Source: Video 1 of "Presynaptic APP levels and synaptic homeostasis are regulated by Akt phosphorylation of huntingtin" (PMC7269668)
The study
The authors grow mouse cortical neurons in a three-compartment microfluidic chip (presynaptic, synaptic, postsynaptic) that rebuilds an oriented corticocortical network, and use it to study how amyloid precursor protein (APP) is handled in axons and dendrites and whether huntingtin plays a part.

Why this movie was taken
It is part of the baseline description of APP in axons, with no huntingtin mutation or Akt construct mentioned (presumably wild-type neurons). Embryonic (E15.5) cortical neurons in the presynaptic compartment were transduced at day in vitro 8 with a lentivirus for APP tagged with mCherry, and filmed at day 13 by spinning-disk confocal. The view is the distal part of the 500 µm long microchannels, which only presynaptic axons reach. Single panel, grayscale; the signal appears dark on a light background and reports APP-mCherry. Channels run vertically: soma side at the top, axon terminals at the bottom, so anterograde is down and retrograde is up. Recorded at 5 Hz for 60 s, with a printed clock. Scale bar 20 µm.

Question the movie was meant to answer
Do APP-mCherry vesicles move in these axons, and if so in which directions, how fast, and how many?

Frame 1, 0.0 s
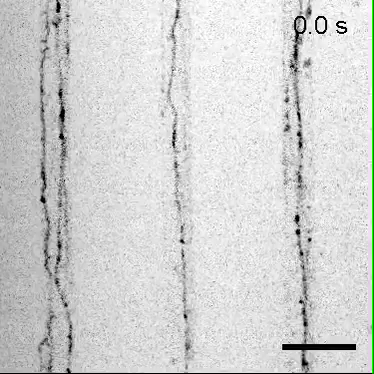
Cortical axons, already hundreds of micrometres from their cell bodies, run through three microchannels here and carry APP toward their terminals. APP is a transmembrane protein, so it cannot diffuse freely down the axon; it is made in the soma, passes through the Golgi and leaves in post-Golgi vesicles. Work in other neurons shows kinesin-1 pulling these carriers anterograde along microtubules, whose plus ends point to the terminals, while dynein returns APP-containing endosomes and degradative organelles to the soma. Huntingtin is known to scaffold both motors, which is why this baseline matters.

In this frame APP-mCherry has clearly reached the distal axons five days after transduction. It sits in discrete puncta strung along thin axons, with fainter signal between them that probably combines small or crowded carriers with APP in the axonal membrane. Puncta differ in brightness: the largest, in the axons of the right-hand and left-hand channels, may be endolysosomes, clustered vesicles or cargo held in varicosities, while the small ones better fit single transport carriers. Several axons share a channel, and two converge in the left one, so tracks could overlap. A still cannot separate moving from parked vesicles or give direction; the next seconds must show that.

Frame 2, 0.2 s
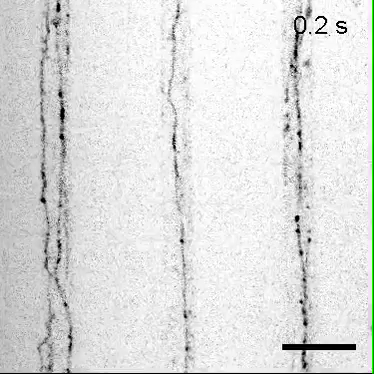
APP-mCherry cargo may already be behaving in two ways over this fifth of a second. The large puncta in the right-hand axon, the compact one in the terminal-side half of the middle axon and those in the left-hand channel keep their places to within a few tenths of a micrometre. This fits endolysosomes or cargo paused in varicosities, but the interval is too short to call them immobile. The elongated bright cargo farther soma-side in the middle axon seems different: it shifts about 1 µm toward the terminals, which would be near 5 µm/s. A single step is small against a body several micrometres long, so this is only a hint of a fast, kinesin-like run.

The fainter signal between them does rearrange. Small spots below the compact punctum of the middle axon, and along the terminal-side stretch of the right-hand axon, no longer match their earlier pattern. Small kinesin- or dynein-driven carriers could do this, but so could noise or slight focus changes. I cannot pair these spots with confidence, so neither direction nor speed can be assigned to them yet.

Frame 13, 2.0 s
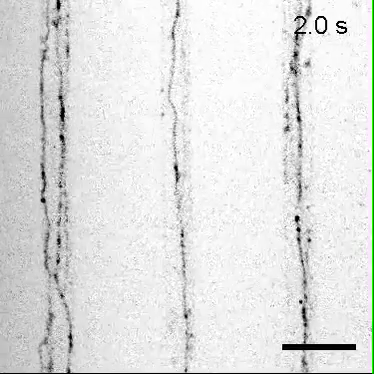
APP-mCherry carriers are now clearly being driven both ways. In the middle axon, the elongated carrier runs anterograde by about 8 µm in 1.8 s, roughly 4.5 µm/s, and leaves its starting stretch faint. In other neurons APP carriers move at 2–10 µm/s (PMC5406469), so this is probably a kinesin-1-driven post-Golgi carrier; a tight train of vesicles could look the same.

In the right-hand axon, a rounder punctum moves steadily back toward the soma by about 4 µm, near 2 µm/s, while a neighbour just terminal-side of it stays put. Farther toward the terminals a second punctum does much the same, closing on the pair of large compartments. This fits dynein hauling APP-containing endosomes, although cargo identity cannot be read from APP alone. The divergence of these carriers from the elongated one rules out stage drift.

The largest compartments in the right- and left-hand channels remain parked.

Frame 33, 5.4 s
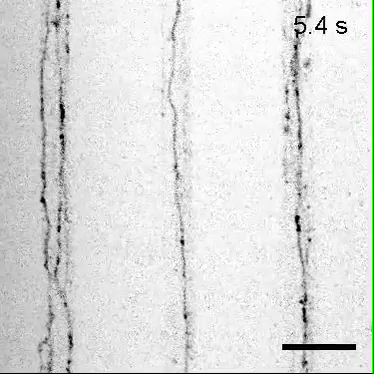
APP-mCherry carriers in these axons do not all run continuously: some keep going, while others stop. In the middle axon, the elongated carrier continues anterograde for about 11 µm up to 4.8 s, near 4 µm/s, and although it dims it is still advancing on the parked punctum at 5.4 s. Faint stationary cargo where it had been was overtaken rather than left behind. Just soma-side of the parked punctum, a smaller body creeps about 3 µm anterograde, meets it by 3.2 s and stays, so the parked compartment probably now holds more than one body.

In the right-hand axon, the retrograde carrier keeps heading somaward, about 12 µm at 3.3 µm/s. Near 3.5 s it crosses another APP carrier running anterograde at about 4.6 µm/s, and both carry on, so opposing traffic shares this stretch; separate microtubules, or separate axons in one bundle, would allow it. The punctum terminal-side of it stays parked throughout. Farther along, the second retrograde punctum reaches the pair of large compartments around 3 s, and signal later fills the gap between them. This suggests cargo gathering at a varicosity or endolysosome, though fusion cannot be resolved.

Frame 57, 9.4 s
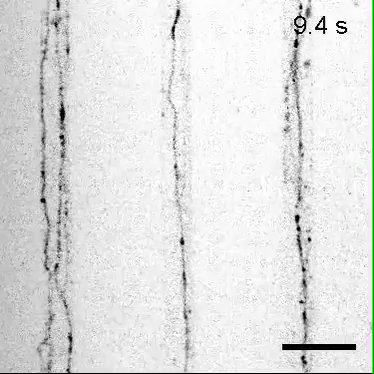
The elongated anterograde APP carrier of the middle axon passes a parked compartment without dislodging it. It lies just soma-side of the bright punctum at 6.0 s, overlaps it at 6.6 s and is beyond it by about 7.4 s, at roughly 4 µm/s. It then slows to about 2–3 µm/s and dims. The punctum stays put, so stationary cargo does not block the axon; the carrier probably uses another microtubule or steps around it. Exchange of APP during the overlap cannot be excluded. Behind it, new and brighter cargo enters from the soma side just before 8 s and by 9.4 s spans about 7 µm, either a long tubule or a train of vesicles.

In the right-hand axon, a punctum near the terminals creeps somaward at about 1 µm/s, probably dynein-driven, past a parked neighbour. The faster retrograde carrier seen from the start keeps going somaward through the convergence of axons, slowing to 1.5–2 µm/s. A streak now extends terminal-side of the large parked pair, so some of the signal that filled their gap was probably passing through.

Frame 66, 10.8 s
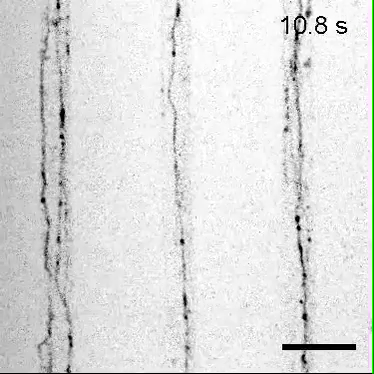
In the middle axon, the 7 µm anterograde signal now separates, so at least two bodies can part company. Its leading end has become a compact punctum that keeps advancing without a visible pause, about 6 µm in 1.4 s to reach 10.8 s, near 4.6 µm/s. The rest of the cargo stays close to the soma-side edge, even drawing back slightly as the two part. This favours the train of vesicles over a single tubule, although a tubule could have broken; one member probably has kinesin engaged while the others are held.

Terminal-side of the parked bright punctum, the elongated carrier that had passed it advances about 6 µm, mostly by 10.4 s, then slows sharply a few micrometres before another stationary punctum. A local microtubule obstacle or motor regulation could stall it.

In the right-hand axon, the two large parked compartments are distinct again, with the streak now lying beyond them, further support for passing cargo rather than fusion. Within that streak a small punctum heads the other way, probably somaward at about 4 µm/s.

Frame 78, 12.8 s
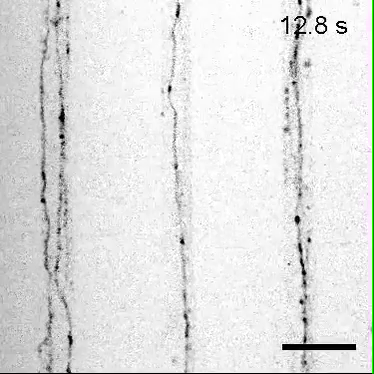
In the middle axon, anterograde cargo holds its fast pace without stopping. The compact punctum that broke from the train follows the axon's bend for about 9–10 µm in 2 s, near 4.7 µm/s, probably under sustained kinesin-1 drive. Further toward the terminal, the APP cargo that had slowed reaches the stationary punctum by 11.2 s, overlaps it for about a second, and by 12.6 s elongated signal lies beyond it while the punctum remains. This is probably the same cargo passing, so the slowing was temporary, although release of cargo from the punctum is possible.

In the right-hand axon, two retrograde bodies reach the large parked compartment. The smaller of the paired compartments shifts about 2 µm somaward between 10.8 and 11.6 s and becomes indistinguishable from its neighbour; it had been parked until now. A fainter punctum follows at about 4 µm/s and arrives by about 12.4 s. Dynein probably drives both, and overlap, tethering or fusion would look alike here. Anterograde signal leaves a widening gap beyond them after 12.2 s, consistent with crowded carriers in transit.

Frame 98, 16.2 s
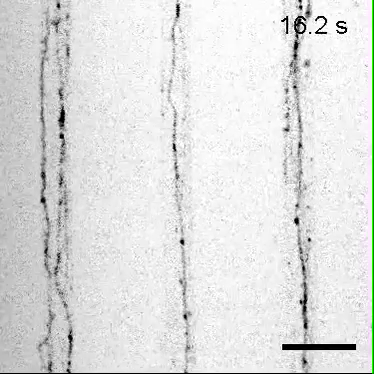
In the right-hand axon, a retrograde body probably emerges on the soma side of the large parked compartment. The joint body elongates at 13.4 s, and by 14.0 s a distinct punctum lies somaward, then steps away at about 1.2–1.5 µm/s to sit roughly 4 µm off at 16.2 s. This weakens the fusion reading and fits a dynein-driven endosome passing a stationary one. Two bodies had arrived, so which one left is unknown, and budding of new cargo would look similar. Terminal-side of the pair, elongated APP cargo moves anterograde by about 15 µm through parked puncta, near 4 µm/s, supplying the direction of the earlier streak.

In the middle axon, the compact carrier keeps about 4.6 µm/s for another 16 µm, so its run is now some 30 µm without a visible pause, consistent with sustained kinesin drive. Near the terminal, the elongated cargo beyond the stationary punctum runs on at roughly 4 µm/s and leaves the view only between about 15 and 16 s, while the punctum remains.

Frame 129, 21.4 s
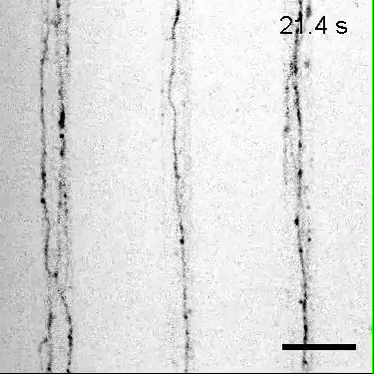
Dynein-like retrograde transport is now sustained in several axons. In the right-hand axon, the compartment that emerged beside the large parked one keeps heading somaward for another 9 µm at about 1.8 µm/s, clearly an independent carrier, though its passing or budding origin stays unresolved. Terminal-side of the parked compartment, another punctum moves about 4 µm somaward at about 1.4 µm/s, then nearly halts from about 19 s, as if motor engagement were intermittent. In the left-hand channel, a faint punctum in the outermost axon runs somaward some 20 µm past two parked puncta at over 4 µm/s, as fast as the anterograde carriers.

In the middle axon, the compact anterograde carrier holds nearly 5 µm/s until about 18.6 s, a run of roughly 45 µm since it left the train. It then slows to about 1.5 µm/s for a second and regains about 4 µm/s, ending as elongated signal just soma-side of the parked punctum. A change in motor number, load or microtubule track could explain this. Before it arrives, a small body steps about 2 µm terminal-side out of the parked compartment and is back by 21.2 s, so this parked cargo is more than one body.

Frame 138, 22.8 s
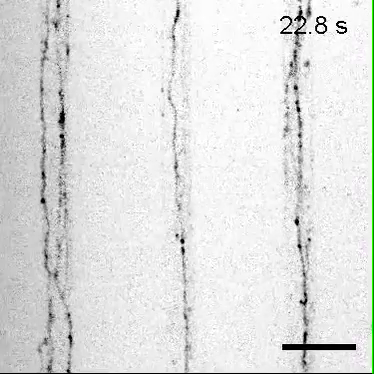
In the middle axon, the long-running anterograde carrier probably passes the parked bright compartment with little or no lasting delay. Its elongated signal closes the last 3–4 µm by about 22.0 s and overlaps the compartment until roughly 22.4 s. By 22.8 s, a distinct punctum lies about 2.5 µm terminal-side while the compartment stays put. If it is one carrier, it averages about 4–5 µm/s, so its kinesin drive recovered after the slower phase. Release of APP cargo from the compartment could look the same. A fainter spot slips past in the opposite direction: it lies slightly off the axon's line, first terminal-side of the compartment and by 22.8 s soma-side of it, at roughly 3 µm/s. It is a retrograde carrier on a thin process beside the main axon, not cargo dropped by the anterograde one.

In the right-hand axon, the retrograde carrier moves another 3 µm somaward, near 2.5 µm/s, and can still be followed faintly among other APP puncta. The retrograde punctum beyond the large parked compartment creeps about 1 µm somaward, so its halt was a pause, fitting intermittent dynein-driven motion.

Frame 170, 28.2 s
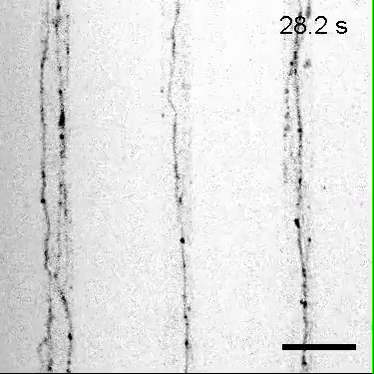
Opposing carriers have passed the parked compartment of the middle axon on different tracks. The anterograde carrier just beyond it runs about 25 µm in 5.4 s, near 4.7 µm/s with no visible pause, and passes a second stationary punctum around 26.4 s without displacing it. The matching speed supports one kinesin-driven carrier having passed the compartment. The retrograde carrier moves somaward about 8 µm by 25.6 s, near 2.8 µm/s, along the thin neighbouring process, then joins the main line, slows and nearly stops at about 10 µm. Waning dynein engagement, or an obstacle where the processes meet, could halt it. At the soma-side edge, the cargo left behind by the train ends its long stay after about 24 s and starts anterograde as an elongated body, about 8 µm in 4 s.

In the right-hand axon, the retrograde carrier is probably crossed by an anterograde one near 25 s, then parks until about 28 s. The intermittent retrograde punctum creeps about 6 µm at roughly 1.1 µm/s and now abuts or overlaps the large parked compartment. This repeats the earlier encounter; whether it will pass, tether or fuse cannot be told yet.

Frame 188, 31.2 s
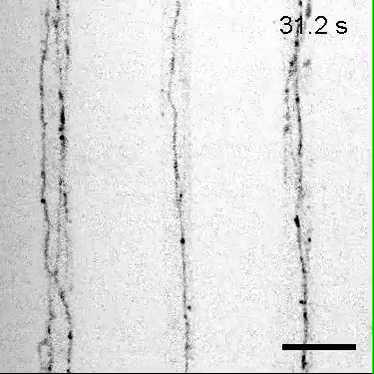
Dynein-like transport restarts in the right-hand axon after a pause of about 3 s. The parked retrograde punctum, probably the carrier that left the large compartment at about 14 s, heads somaward by about 8 µm in 3 s. It barely moves at first, then reaches 3–4 µm/s and continues at about 2–3 µm/s. Such changes within one run fit varying motor engagement. In the left-hand channel the fast retrograde punctum of the outermost axon still runs at over 4 µm/s, so speed alone cannot identify the motor. The punctum abutting the large right-hand compartment has not separated; passing remains possible but unproven.

In the middle axon, the anterograde carrier holds nearly 5 µm/s and leaves toward the terminal by about 30 s. The retrograde carrier creeps only about 1–1.5 µm more and is nearly stationary. The elongated cargo near the soma-side edge has slowed to 1–2 µm/s.

Also in the left-hand channel, a small APP body now lies between the large compartment and its terminal-side neighbour. The "single" compartment was probably a cluster or overlapping cargo, though budding is possible.

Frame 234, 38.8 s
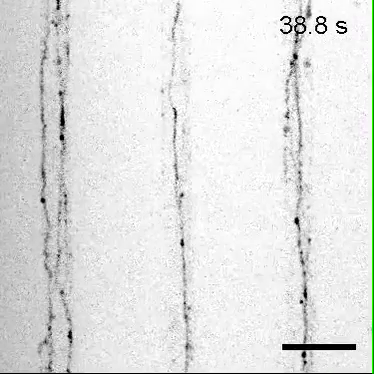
Dynein-like transport of APP cargo in the right-hand axon continues without a clear stop, but more slowly. The bright retrograde punctum covers about 12 µm in 7.6 s, near 1.5–2 µm/s until about 36.4 s, then roughly 1 µm/s as it reaches a parked punctum where axons converge. The two lie side by side at 37.6 s, and one is probably already somaward of the other by 38.8 s. Crowding or fewer engaged motors could slow it. An anterograde punctum leaves the terminal side of the large compartment at about 32 s and runs some 11 µm near 4 µm/s; it probably passed through from the soma side. The compartment then becomes compact again, so the fate of the cargo that abutted it stays open.

In the middle channel, a fainter neighbouring axon also carries APP: a small punctum runs anterograde at about 5 µm/s from 35.0 s and, though it dims briefly, is still running at 38.8 s. In the main axon, the elongated cargo rounds the bend more slowly, averaging 1.5 µm/s. The stalled retrograde carrier stays put. In the left-hand channel, the small intervening body has crept some 2 µm terminal-ward and joined its neighbour by about 37.5 s.

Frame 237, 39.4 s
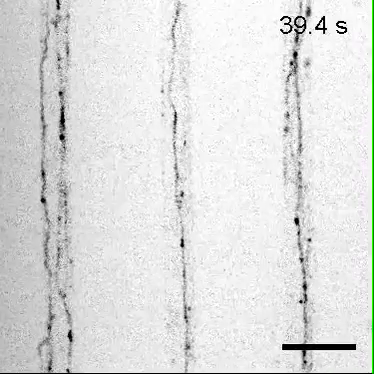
The small anterograde APP punctum in the faint axon of the middle channel simply keeps running. It moves toward the terminal by about 3 µm in 0.6 s, near 5 µm/s, the same pace at which it was first seen at 35.0 s, so it has now gone over 20 µm without a visible stop. This fits a carrier with sustained kinesin drive, probably post-Golgi, in an axon whose overall APP signal is faint. In the main axon, elongated cargo just past the bend advances only about 1 µm, so slow and fast anterograde cargo coexist within one channel.

In the right-hand axon, the soma-side member of the pair at the convergence edges another 0.5 µm somaward while its partner stays put, supporting my reading that the retrograde carrier has passed a parked compartment. Its pace, near 1 µm/s, has not recovered. The largest parked compartments in the right- and left-hand channels and the stalled retrograde carrier in the middle axon hold their places. Nearer the terminals in the right-hand axon, one bright body separates from parked puncta and begins to edge somaward.

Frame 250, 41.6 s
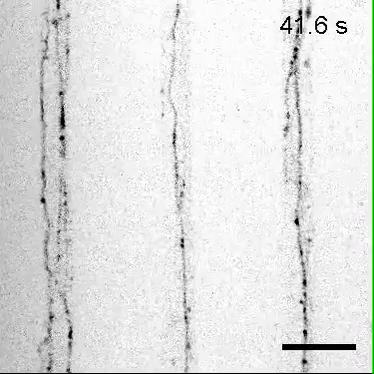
One APP carrier near the terminals of the right-hand axon reverses direction. The bright body creeps about 2 µm somaward until 41.0 s, then turns and starts back toward the terminals. Opposite-polarity motors carried together by one vesicle could do this, with control passing from dynein to kinesin, although replacement by an unseen second body cannot be fully excluded. Farther toward the terminals, another bright punctum comes into clear view and moves somaward at about 2–2.5 µm/s, so it came from the terminal side.

In the middle channel, the small punctum of the faint axon covers another 11 µm in 2.2 s, near 5 µm/s, and comes close to the stalled retrograde carrier, which does not move. In the main axon, the elongated cargo advances only about 5 µm, averaging 2–2.5 µm/s. Earlier carriers used this stretch at 4–5 µm/s, so a larger load or fewer engaged motors is more plausible than a poor track. Its bright parked compartment now looks double, as one member slips slightly toward the terminals.

At the convergence, the right-hand retrograde carrier gains about 1.3 µm somaward, near 0.6 µm/s, still weakening.

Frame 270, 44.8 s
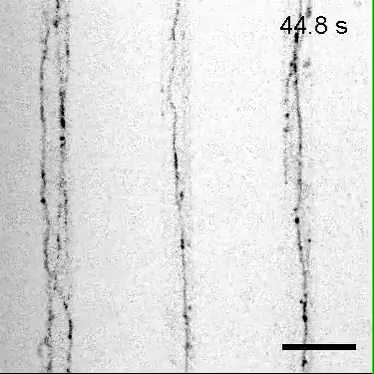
Opposing APP carriers converge on one stretch of the right-hand axon near the terminals. A bright punctum moves about 4 µm somaward, fastest at first and under 1 µm/s by the end. The body that had turned around travels about 8 µm anterograde, near 2.5 µm/s, past where its somaward creep began. They sit almost together at 44.8 s, so passing or contact is unresolved. At the convergence, the retrograde carrier gains about 3 µm, near 1 µm/s, so its decline was not lasting. A faint punctum now lies about 2–3 µm soma-side of the large parked compartment, appearing from about 42.4 s; it may be the cargo that had abutted it, or newly budded.

In the middle main axon, the slow elongated cargo creeps at under 1 µm/s until 43.6 s, then speeds up to about 3.5 µm/s. A fixed load limit alone cannot explain this; changing motor engagement or a local obstacle fits better. In the neighbouring faint axon, the small punctum holds about 5 µm/s past the stalled retrograde carrier, which stays put.

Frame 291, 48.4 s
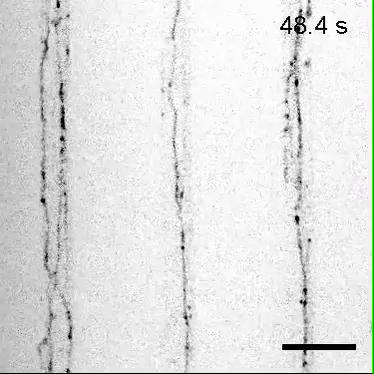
Opposing APP cargoes near the terminals of the right-hand axon pass each other. After little net movement until about 46 s, the bright retrograde punctum resumes its somaward run, draws level with a small parked punctum by about 47.2 s and lies clearly beyond it by 48.4 s, a gain of about 7 µm, near 2 µm/s, probably under dynein. Anterograde cargo leaves the meeting point at 2.5–3 µm/s, about 9 µm by 48 s, most simply the carrier that had turned around. Their meeting was therefore probably a passage, though crowding hides the exchange itself. Far soma-side, a bright punctum now runs anterograde through the convergence, about 12 µm at 3–3.5 µm/s.

In the middle main axon, the elongated anterograde cargo advances about 2 µm, all but halts from 45.4 to 46.6 s, then restarts at about 3 µm/s. It dims and lengthens as it comes alongside the stalled retrograde carrier. These stops and restarts support intermittent motor engagement, while the lengthening may mean a cluster spreading out. Farther along, the parked bright compartment resolves into two bodies; the soma-side one starts to move away somaward at about 48 s.

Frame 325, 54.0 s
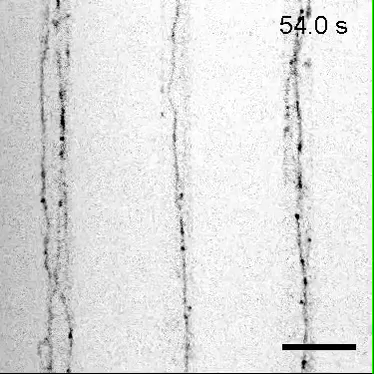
The bright anterograde APP punctum of the right-hand axon keeps running toward the terminals, covering about 17 µm in 5.6 s. It runs near 3.5–4 µm/s at first, then about 2.5–3 µm/s from 51.2 s, without stopping. Kinesin is the likely motor, with fewer motors engaged or more crowding later.

Ahead of it, the faint punctum that lay soma-side of the large parked compartment moves off somaward, about 4 µm from 51.2 s at 1.5 µm/s, and nearly meets a slow anterograde body. It may be the cargo that had abutted the compartment, which would argue against fusion, but budding remains possible. Nearer the terminals, the retrograde punctum gains about 8 µm in uneven steps, almost halting near 52 s, and a second punctum follows it. This again fits intermittent dynein drive.

In the middle main axon, elongated cargo passes the stalled retrograde carrier, which stays put. Of the two parked bodies farther along, the soma-side one has stopped about 4–5 µm from its partner, and the elongated cargo is now closing on it. In the faint neighbouring axon, a second, dimmer punctum runs anterograde at about 5 µm/s, so this axon too is supplied repeatedly.

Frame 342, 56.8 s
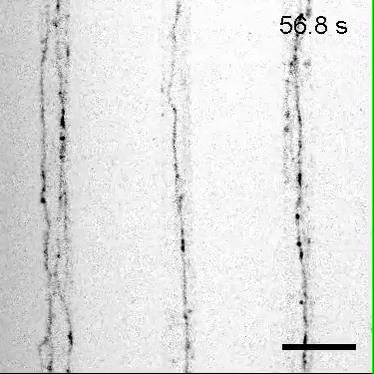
Retrograde APP cargo now moves as a pair in the right-hand axon, probably under dynein. The leading punctum gains about 5 µm somaward, near 2 µm/s until 56.4 s, while the one behind starts slowly, then reaches roughly 3–4 µm/s. Their spacing falls from about 5.5 to 3 µm, so two carriers heading the same way on one axon keep their own pace, as expected if each has its own motors. Both barely move in the last 0.4 s, short of the large parked compartment, which holds its place.

Soma-side of that compartment, the fast anterograde punctum meets the slower retrograde one at about 56.4 s. Their signals overlap and cannot be told apart for a moment.

In the middle main axon, elongated cargo moves past the soma-side member of the former parked pair and by 56.8 s overlaps the terminal-side one, more slowly than earlier carriers passed. Whether it will clear this one or dock is open. Behind it, two fainter carriers arrive anterograde, one near 3 µm/s nearing the stalled retrograde carrier, one farther back at about 4.4 µm/s.

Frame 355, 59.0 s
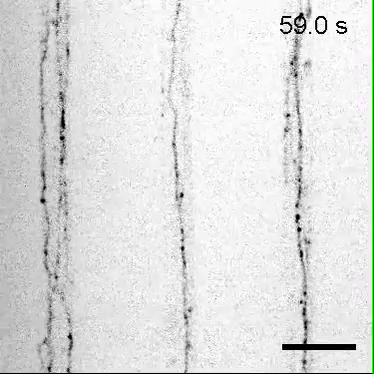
Two APP carriers approach the large parked compartment in the right-hand axon from opposite sides. The leading retrograde punctum gains 3–4 µm at about 1.6 µm/s, while the one behind it now stalls, so their spacing reopens to roughly 6–7 µm. This supports independent, probably dynein-driven control of each. From the soma side, the bright anterograde punctum emerges from its crossing with the slower retrograde one and moves about 7 µm, near 3 µm/s; the other continues somaward, so both got past. Each approaching carrier now lies about 3 µm from the compartment, which holds still. Nearer the terminals, several more APP bodies head somaward.

In the middle main axon, the elongated cargo clears the parked body, its signal stretching about 4 µm beyond it, so it passes rather than docks. The soma-side member of the former pair waits where it stopped. Farther soma-side, another carrier runs anterograde at about 4.3 µm/s. The stalled retrograde carrier brightens as the slower incoming punctum draws level with it, so overlap probably explains the change.

After nearly a minute, fast anterograde runs, retrograde runs that are usually slower and more variable, and long-parked APP cargo coexist in these axons.

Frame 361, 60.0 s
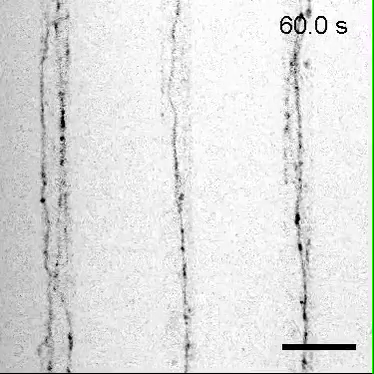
Opposing APP carriers meet at the large parked compartment in the right-hand axon just as the recording ends. The anterograde cargo closes at about 2.5 µm/s and the leading retrograde punctum at about 2 µm/s. By 60.0 s they form one elongated body with the compartment, so passing, docking and fusion remain open. The second retrograde punctum ends its stall, gaining about 1.5 µm, consistent with dynein re-engaging.

In the middle main axon, the elongated cargo becomes a distinct body beyond the parked one and advances about 2 µm, completing its passage, while the body waiting soma-side stays put. Another anterograde carrier farther back holds roughly 4–5 µm/s. The stalled retrograde carrier dims again as the smaller punctum moves on past it, so its brightening was passing signal rather than cargo stopping there.

APP carriers thus move both ways here: anterograde often at 4–5 µm/s, retrograde mostly at 1–3 µm/s but sometimes near 4 µm/s, with long-parked cargo alongside and one likely reversal. This fits kinesin and dynein transport, but motor identity and total numbers need direct tests and kymographs.

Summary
These distal cortical axons carry APP-mCherry in discrete membrane carriers moving both ways, alongside cargo that stays parked. APP made in the soma must be shipped along microtubules; from other work, kinesin-1 drives delivery toward the terminals, and dynein probably drives the return. By 2.0 s, opposite movements appeared in different axons, and near 3.5 s opposing carriers crossed in the right-hand one. In the middle axon, a 7 µm anterograde signal came apart at about 9–10 s. One body ran about 45 µm near 4.7 µm/s, slowed for a second at 19 s, passed a parked compartment at 22 s and left the view at about 30 s. The rest stayed at the soma-side edge until about 24 s, then followed in crawls, stops and restarts and passed the same region by 60.0 s.

Retrograde carriers were usually slower and paused more. One left the large right-hand compartment at 14 s, parked at 25–28 s, then ran on through the convergence. In the left-hand channel, however, a retrograde punctum kept about 4.2 µm/s. Carriers repeatedly passed stationary cargo, and opposing carriers converged on the large right-hand compartment at 60.0 s. Pauses and restarts suggest changing motor engagement or local obstacles.

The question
APP vesicles do move, in both directions: the movie answers that clearly. Frames at 0.2–2.0 s first show it, and the crossing near 3.5 s shows it on one axon or tight bundle. Speed is answered partly. Fast anterograde runs reached about 4–5 µm/s (9–18.6 s; 35–44.8 s), but slow ones fell below 1 µm/s. Retrograde runs were mostly 1–3 µm/s (16.2–21.4 s), with one of about 4.2 µm/s over some 70 µm (15–31 s). Cultured neurons elsewhere gave about 1–9 µm/s anterograde and 1–5 µm/s retrograde (PMC3889811). These are conspicuous carriers, so they are not population means. Number is answered only in part, and the balance differs between axons: the middle main axon showed five conspicuous anterograde carriers, with its one clear retrograde carrier arriving from a side process, while the outermost left-hand axon showed one long anterograde and three long retrograde runs. Carriers overlap, several axons share a channel, and dim ones are lost. Kymographs across many axons are needed for flux, direction ratio and pausing.

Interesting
1. Parked cargo rarely blocks traffic. Carriers passed the middle axon's bright compartment at 6.0–7.4 s and at 22.0–22.8 s, while a retrograde one slipped by on a thin neighbouring process. They may use other microtubules; exchange of APP is possible. Confidence is high for passage, low for the mechanism. Two-colour or photoconvertible APP with super-resolved microtubules would test it.

2. "Parked" compartments slowly rearrange. The left-hand channel's large one shifts about 2 µm toward the terminals, while a punctum in the neighbouring axon holds still. The middle axon's took in a creeping body at 3 s, looked double from about 41 s and split at 48 s, its members ending 4–5 µm apart on either side of the old site. Clusters may exchange members or tethering may be weak. Confidence is high for the movement, low for the cause; lysosome and synaptic markers with longer imaging would help.

3. One carrier probably reverses. Near the right-hand terminals, a bright body crept somaward, turned at about 41 s and ran back anterograde. Both motors on one vesicle would explain it. Confidence is moderate, because crowding could hide a second body; sparse labelling would settle it.

4. Retrograde carriers repeatedly meet one right-hand compartment (11–14, 28 and 60 s), and puncta later appear on its soma side (14 and 42 s). It could be a varicosity or an endolysosomal fusion site. Confidence in a special site is low; LAMP1/Rab7 imaging and content-mixing assays could tell.

